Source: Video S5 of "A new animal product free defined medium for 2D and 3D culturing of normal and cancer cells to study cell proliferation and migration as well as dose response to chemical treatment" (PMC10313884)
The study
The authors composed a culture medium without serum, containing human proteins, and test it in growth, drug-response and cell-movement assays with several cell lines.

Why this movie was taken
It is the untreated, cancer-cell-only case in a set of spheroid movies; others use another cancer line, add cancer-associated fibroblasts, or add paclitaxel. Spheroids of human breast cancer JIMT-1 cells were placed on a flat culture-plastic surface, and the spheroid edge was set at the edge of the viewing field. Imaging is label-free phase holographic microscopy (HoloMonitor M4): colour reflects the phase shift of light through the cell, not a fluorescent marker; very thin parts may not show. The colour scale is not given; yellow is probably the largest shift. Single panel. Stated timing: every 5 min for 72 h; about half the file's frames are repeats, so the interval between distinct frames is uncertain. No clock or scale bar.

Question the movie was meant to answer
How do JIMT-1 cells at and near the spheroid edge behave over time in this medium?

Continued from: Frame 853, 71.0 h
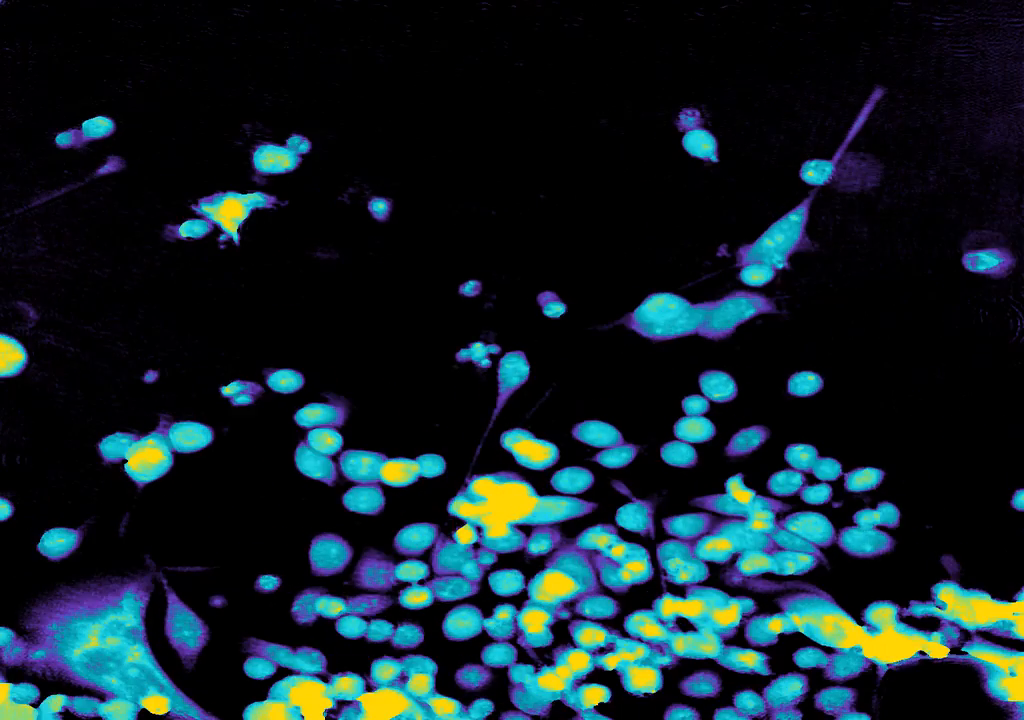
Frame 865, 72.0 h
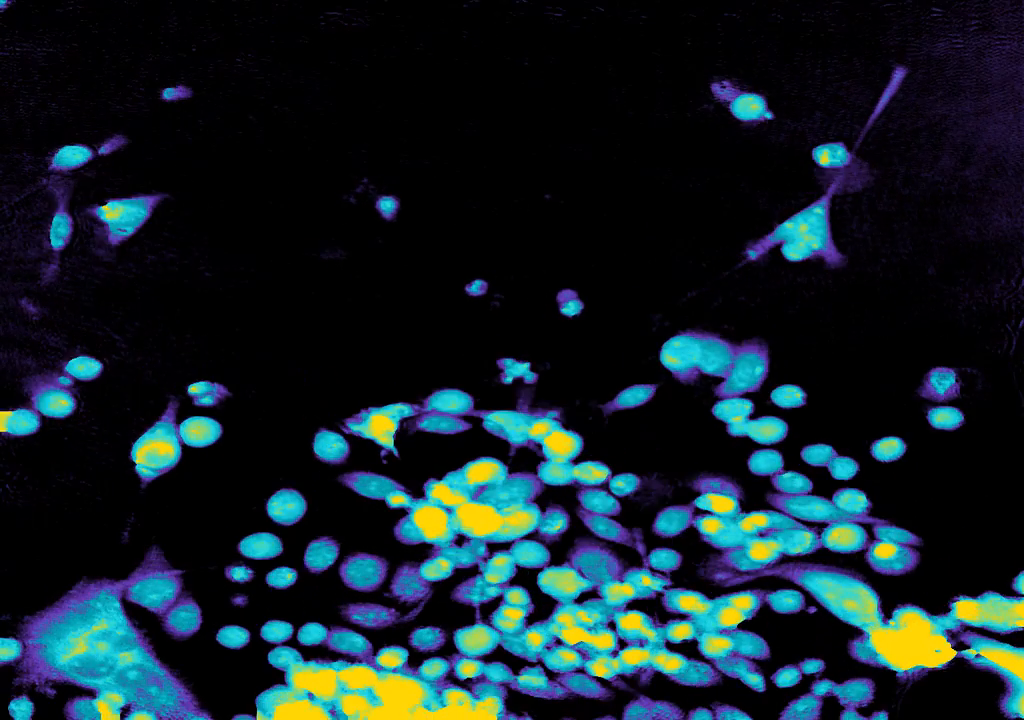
The tug-of-war at the apex ends at the rear: the teardrop cell is hauled back into the crowd. Its front briefly re-broadens at 71.2 h, but its body slides down the shortening tail and meets the crowd's edge by 71.5 h. It then appears to re-stretch sideways among its neighbours. This supports a firm rear anchor under actomyosin tension overcoming a poorly attached front. The touching cells beside it draw back toward the crowd too, while the apex spindle keeps its outward arm and spreads two rear processes.

The ragged body crosses open plastic to the crowd's edge by 71.8 h, constantly redrawing its points, as an attached, contractile crawler would. Two compact cells near its start go the other way: one polarises by 71.3 h, the other becomes bipolar by 72.0 h.

At 72 h, JIMT-1 cells in this medium remain motile, adhesive and shape-switching, but exchange in both directions limits net advance. They have also proliferated, since divisions were seen from 4.5 to 68.5 h, while a few cells near the apex died. How much of the crowd's growth comes from division rather than immigration stays open.

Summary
JIMT-1 cells disperse from the spheroid by balancing cell-cell contact against grip on plastic, and they divide as they go. At 0 h most are compact and few have spread. Single cells become bipolar spindles by 18 h, and a loose compact stream follows by 27 h. Allowing for the field shift in the first 10 min, the front gains about five to eight compact-cell diameters, depending on how dense a front is counted, most of it by about 39 h. After that, cells mainly fill in behind it and exchange in both directions.

Attached cells extend a process, anchor it, then haul or retract. The apex spindle hauls itself outward from 48.8 to 50.5 h, reverses near 55 h and stretches a long arm from 63.9 h; a teardrop-shaped cell is dragged back to the crowd by its tail at 71.5 h. Actin-driven extension, actomyosin pull and uneven integrin adhesion probably explain this, though none was labelled. Compact cells also migrate, at least one steering with a thin lamella (38.5–40.7 h). Clusters form and break within hours, suggesting weak cell-cell adhesion.

At least five compact cells divide into equal daughters, at about 4.5, 16.3, 27.0, 49.7 and 68.4 h. Two apex cells probably die, each shrinking to a granular remnant with a pale blister (46.9–49 h and 56–59 h).

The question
The movie answers this largely. Cells near the edge stay motile for 72 h in this medium, switching reversibly between compact and spread forms. They move as scouts, short-lived groups and a loose crowd, without a firm collective sheet (18, 38.5, 50.5, 62.7 and 72 h). They also proliferate throughout, so the medium permits division without stroma.

Net outward advance is modest, and many cells turn back. The area covered by cells more than triples between 0.2 and 72 h. Division contributes, but its share cannot be separated from immigration and unstacking, because divisions inside the dense crowd would be missed. The spheroid itself lies mostly outside the field, so its shrinkage or growth is unknown. Without a serum control, this movie cannot assign any behaviour to the medium.

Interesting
1. A very large flat cell beside the spheroid shows several nucleus-like ovals with denser spots (about 45–51 h) and carries compact neighbours, which slide off by 65.2 h. It is probably one multinucleate giant cell; tumour-derived lines are known to contain such cells (PMC5923373). I am fairly confident of the riding and moderately so of multinucleation. Nuclear and membrane labels, DNA content and two-colour mixing would show whether it arose by fusion or failed division.

2. Small bodies with thin fringes or discs cross open plastic near 49, 52.5 and 61 h at about 14–15 compact-cell diameters per hour on nearly the same heading, then slow or stop near the apex. They resemble the blistered remnants of the two cells that died there, so passive drift of dead cells is likelier than crawling. My confidence is moderate. Annexin V, a membrane-integrity dye, a caspase-3 reporter and flow-tracking beads would test this.

3. A hollow giant body keeps a graded wall and an enclosed body from 9 to 27 h and again from 40.5 h, and widens to a broad ring by 62.7 h. The jagged, rapid flips between about 31 and 40 h are phase-reconstruction failures, but the steady hollow is probably a real fluid-filled space or an opening onto bare plastic. My confidence is moderate. Confocal sections with a membrane label and fluorescent dextran would settle it.

